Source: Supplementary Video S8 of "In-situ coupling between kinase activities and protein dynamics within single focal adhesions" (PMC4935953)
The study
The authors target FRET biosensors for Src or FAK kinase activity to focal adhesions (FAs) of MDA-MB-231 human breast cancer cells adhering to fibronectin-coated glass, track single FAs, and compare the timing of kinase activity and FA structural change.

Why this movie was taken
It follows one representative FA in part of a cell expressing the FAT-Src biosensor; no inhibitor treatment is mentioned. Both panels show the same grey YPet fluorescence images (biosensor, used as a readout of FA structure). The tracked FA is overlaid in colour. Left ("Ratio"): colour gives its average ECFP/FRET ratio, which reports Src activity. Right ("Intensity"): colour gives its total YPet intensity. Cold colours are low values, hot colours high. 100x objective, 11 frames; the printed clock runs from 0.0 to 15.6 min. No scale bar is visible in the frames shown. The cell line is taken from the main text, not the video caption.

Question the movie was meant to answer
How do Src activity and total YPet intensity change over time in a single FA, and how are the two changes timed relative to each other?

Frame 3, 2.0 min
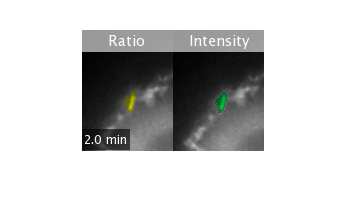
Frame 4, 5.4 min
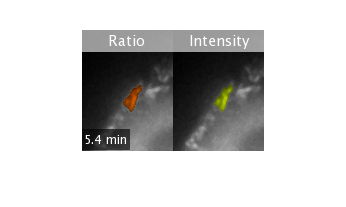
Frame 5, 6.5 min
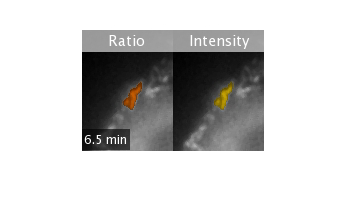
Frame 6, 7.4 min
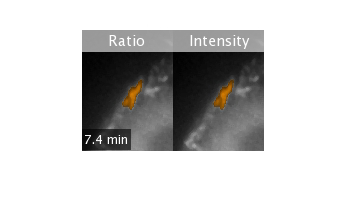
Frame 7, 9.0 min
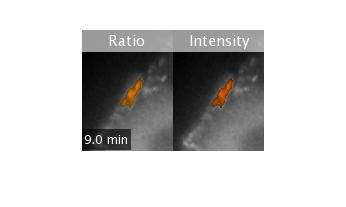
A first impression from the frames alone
Src activity rises in two waves that match sideways incorporation of peripheral material, while total scaffold climbs through both. Seen: the average ratio rises to near the top of its scale by 5.4-6.5 min, drops to the upper-middle range at 7.4-10.0 min, then climbs again at 12.3 min and after. Coded total intensity rises throughout 0.0-12.3 min. The first rise coincides with the flank lobe and the second with the widening tip and the merging spot. The trough coincides with axial extension and consolidation. Known: integrin clustering can activate Src. Inference: Src activity may track the fraction of newly captured, loosely built clusters, not adhesion size. The second rise could also begin turnover, and one adhesion with two waves may match by chance.

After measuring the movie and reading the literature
Two Src activity rises in one adhesion
In one cell adhesion, average Src activity rises, dips slightly and rises again, as the source paper already plots, and the suggested match to sideways growth was not found when measured.

A focal adhesion is a cluster of proteins that anchors a cell to its surface. One adhesion in a breast cancer cell was followed for 15.6 minutes with a sensor for Src kinase. The first reader saw Src activity rise in two waves and proposed that each wave marks sideways capture of peripheral material.

The link to shape fails. In this one adhesion, after aligning the outlines, sideways growth does not follow the Src steps (Spearman 0.10, p=0.78, ten intervals). The largest sideways gain, at 13.2 min, brings almost no ratio change. The largest ratio step comes last, while the adhesion loses a third of its area. The first rise does overlap the flank lobe, but lengthwise growth was also fastest then. Without the last frame a weak positive trend remains (0.43, p=0.25), and without alignment it was 0.58, p=0.08. None of the four single-adhesion movies measured shows a positive link; one FAK movie shows the opposite. Whether the new lobes carry more Src activity is untested, because each overlay shows a single average.

The time course is real in the displayed data. Average ratio rises from 0.58 to 0.79 of the scale by 5.4 min, dips to 0.75, recovers to 0.84 by 13.2 min and ends at the top. The dip is about 1% in ratio. Total intensity climbs to 12.3 min, then falls.

The source paper plots this same curve in Fig 5e, describes oscillatory kinase waves in adhesions that later disassemble and defines the second rise as the phase that leads disassembly. Fig 6 draws Src acting in both phases. The other Src movie also dips and re-rises, by 0.043 and 0.059, in an adhesion with no clear lobe during those dips. That makes 2 of 2 Src adhesions with a dip, and it meets one of the reader's own refutation conditions, with one adhesion.

Several measurements limit this. Background brightness and contrast step up at 12.3-13.2 min, together with part of the second rise; I earlier called the background steady, and that was wrong. Larger ratio steps fall in longer gaps between frames. Without the raw channels neither can be excluded as a contributor.

Related work shows force-linked FAK oscillations in single adhesions, pulsatile Fyn and Src-family-dependent Cas clusters at adhesion edges. The waves are published, their cause is untested here, and the added interpretation is not supported. I score it low.

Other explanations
1. Src tracks newly captured peripheral clusters (first reader), about 6%. For: the first rise overlaps the flank lobe; weak positive trend without the last frame. Against: the largest lateral/merging gain (80 px) brings +0.008; the largest ratio step comes with 7 px gained and 119 lost; no positive link in S5 (-0.13, p=0.60), S4 (-0.67, p=0.025, opposite in sign, FAK) or S7 (-0.14, p=0.70, FAK).
2. Segmentation, background or focus changing the average ratio, about 12% as main cause, more likely as a contributor. For: mean intensity per pixel halves during the first rise; background and contrast step up at 12.3-13.2 min. Against: steps in mean intensity do not follow ratio steps (Spearman -0.04, p=0.91). Raw ECFP and FRET images are not in the movie, so this cannot be closed.
3. Uneven frame spacing: larger ratio steps fall in longer gaps (Spearman 0.69, p=0.03), though per-minute rates still give rise, dip, rise.
4. Bleaching, about 2%: Fig S3a shows stable YPet intensity over 20 min in a FAT-FAK cell; not shown for FAT-Src.

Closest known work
Nearest: PMC4935953, the source (opened): same adhesion, same curve, same two-phase reading; it lacks only the lateral-growth idea, which failed here. Nothing supported is left as new.
PMC12494029 (passages opened): FAT-FAK sensor, force-coupled FAK oscillations at single adhesions; differs in kinase, cell type and cause (traction force, not merging).
PMC10435235 (passages opened): SFK-dependent phospho-Cas clusters precede core adhesion proteins, and Cas is added at the outer edge; supports the general idea, no two waves within one adhesion.
PMC7000222 (passages opened): pulsatile Fyn activity on fibronectin, in cell regions and not per adhesion.

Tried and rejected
Lateral and axial new pixels against ratio steps: without alignment, aligned, per minute and without the last frame; no consistent relation. Aligned test in S5, S4 and S7: no positive relation. Steps in mean intensity per pixel: rejected as driver. The 'background' column of a check included the white frame margin and is withdrawn; a check replaces it and shows that the background is not steady. My earlier statement that it was steady was wrong. S6 decoding after the inhibitor had wide spread at dark blue and was not used. Decoding check: the curve reproduces Fig 5e.

